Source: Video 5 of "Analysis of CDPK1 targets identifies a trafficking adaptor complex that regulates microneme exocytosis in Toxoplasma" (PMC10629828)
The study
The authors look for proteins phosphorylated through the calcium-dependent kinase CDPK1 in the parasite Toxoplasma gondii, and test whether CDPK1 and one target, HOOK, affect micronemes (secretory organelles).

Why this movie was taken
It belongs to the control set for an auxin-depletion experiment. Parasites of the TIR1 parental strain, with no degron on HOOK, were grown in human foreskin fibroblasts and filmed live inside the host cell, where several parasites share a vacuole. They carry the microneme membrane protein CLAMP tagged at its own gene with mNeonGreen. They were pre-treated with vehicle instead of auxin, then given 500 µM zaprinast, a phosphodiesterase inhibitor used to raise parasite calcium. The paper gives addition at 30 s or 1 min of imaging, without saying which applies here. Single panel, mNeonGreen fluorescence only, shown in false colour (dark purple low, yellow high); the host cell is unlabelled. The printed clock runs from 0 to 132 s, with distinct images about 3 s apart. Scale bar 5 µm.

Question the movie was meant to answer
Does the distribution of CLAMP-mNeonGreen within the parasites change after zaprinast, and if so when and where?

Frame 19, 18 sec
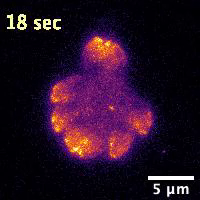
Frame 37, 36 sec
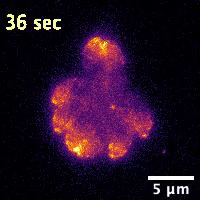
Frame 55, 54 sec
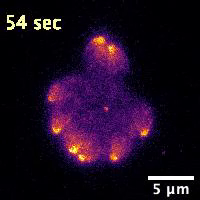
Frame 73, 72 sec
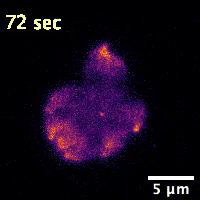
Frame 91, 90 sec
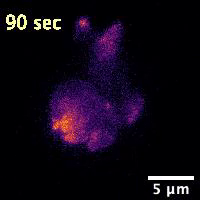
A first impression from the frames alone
CLAMP collapses from broad caps into compact tip foci almost synchronously, well before egress. Seen: caps are broad at 42 s; by 48 s both top tips, the left parasite, both lower-left tips and the rightmost parasite carry compact foci, and the lower-right parasite follows by 54 s while label behind the tips dims. Visible exit comes only at about 90 s. Inference: one sampling interval is too fast for synthesis and too well shared by differently oriented cells for a focus change, so existing micronemes probably move forward as an early, separable step of the calcium response. The background asks whether this happens but does not explain how such a jump is driven or coordinated between cells.

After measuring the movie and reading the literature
Parasite secretory organelles gather at tips before exit
After a drug that raises calcium, at least five of eight Toxoplasma parasites in one vacuole gathered their microneme label into a bright point at the front end within about 12 seconds, before they began to leave; the source paper already reports and measures this response.

First, what is missing. These movies have no volumes, calcium sensor, second microneme protein or conoid marker, so movement of organelles, its driver and any signalling between cells cannot be tested. I saw one vacuole per condition.

Toxoplasma parasites keep micronemes, organelles needed for moving and leaving the host cell, near the front end. The reader noticed that after zaprinast the label contracts from broad caps to bright points, in most parasites together and well before exit.

The event is real. The image refreshes every 6 s. A contrast measure over the vacuole stays at 0.34-0.41 until 42 s, then reaches 0.62 and 0.65; the step is 0.206, against at most 0.057 earlier. Foci are visible in seven of eight parasites. A stricter per-parasite test passes in four of eight at 48 s and five of eight by 54 s; two failures have a sister tip close by, and the upper-left parasite is not separable from noise. 'Almost synchronous' thus means within two images. Mean tip brightness rises while the surroundings dim, which bleaching alone would not produce. The vacuole distorts from 60 s and parasites leave from about 90 s.

A second zaprinast vacuole does the same: seven of nine tracks pass at 89 s and eight by 96 s, one starting an image earlier, before separation. No DMSO or CDPK1-inhibited track clearly passes, although DMSO contrast drifts upward with bleaching. Both HOOK-tagged movies lack a comparable whole-vacuole step before egress, yet their parasites leave, so in those two vacuoles exit did not require foci.

The best explanation is the ordinary one: micronemes gather apically downstream of calcium, CDPK1 and HOOK. The source paper defines this response, scores it per parasite just before egress, and prints this vacuole at 0:30 and 1:00 in Figure 6E. The reader's inference of an early step by existing organelles fits, but label conservation was not shown, and crowding, conoid movement and surface exposure remain inseparable. The driver is not a blank: the paper implicates CDPK1 and HOOK and discusses dynein. Coordination needs no special mechanism, since all parasites receive one drug that raises calcium; connections between parasites exist but are untested here.

What is left is a finer time course in two vacuoles. The cited earlier CLAMP study could not be opened, so even that may be in print. I score it low.

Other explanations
1. Focus or projection change (0.02): against - opposite-facing tips respond, shift about 1 px, DMSO lacks the step, figure panels are maximum-intensity projections. The movie's own projection status is not stated.
2. Bleaching or display scaling (0.02): against - tips brighten in absolute terms while surround dims. For - DMSO contrast also creeps upward as it bleaches (0.43 to 0.79 by the end), so only the step, not the level, is evidence.
3. Conoid extrusion or apical narrowing compressing the label, without net transport (0.06 as sole cause): for - apical deformation from 60 s; against - AID-HOOK parasites move and egress without foci, and the paper's text reports conoid extrusion unaffected by HOOK knockdown, in fixed extracellular parasites. Not directly tested.
4. CLAMP reaching the apical surface by fusion rather than crowding beneath it: cannot be separated at this resolution.
5. Cell-to-cell signal coordinating onset: untested and not needed.

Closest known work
Nearest: PMC10629828 (source; opened): same vacuole, same relocalization before egress, CDPK1 and HOOK dependence. Left over: onset within about two images and its spread between neighbours, in two vacuoles.
PMC10294612 (passages opened): HOOK loss disorders micronemes below the apical polar ring in electron micrographs; no live calcium-driven jump in passages read.
PMC5375643 (passages opened): F-actin network collapses 10-60 s after ionophore, before motility; a different structure.
PMC6372287 (passages opened): residual-body communication and synchronous division, not micronemes.
PMC4850295 (passages opened): zaprinast raises calcium partly through PKG.
PMC10690463 (passages opened): CLAMP complex and secretion; no live relocalization in passages read.
PMC5017925 (tried as Sidik 2016, cited by the source for CLAMP relocalization): not available, not read; it may already contain the timing.

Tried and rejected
Measurements against or weakening the reading: (a) 3 of 8 parasites fail the strict test here, and 1 of 9 tracks in video 2 never passes. (b) At 48 s, 4 of 9 DMSO tracks exceed their own earlier maximum, by 0.02-0.20, so small rises are noise. (c) DMSO contrast drifts up with bleaching and has single steps to +0.072. (d) The largest contrast step in the main movie is +0.320 at 96-102 s during egress; the outlier score printed in a check for this movie belongs to that, not to 42-48 s. (e) Tip gain (+3.0 thousand units) and cap loss (-17 thousand) at 42-48 s do not balance; cap losses of 10-24 thousand also occur earlier, so transport is not proved. (f) My earlier claim that foci fade after 54 s is narrowed: rightmost is still 2.46 and one top tip 2.68 at 72 s, others fall, and bleaching and tilt confound it. (g) Tracks were seeded where foci were bright, and some merged; controls were seeded the same way.
Also checked: frame repeats, regular six-fold, no splice; early saturation in videos 2 and 3 (326 and 188 pixels) biases their first ratios low but is small at the step.

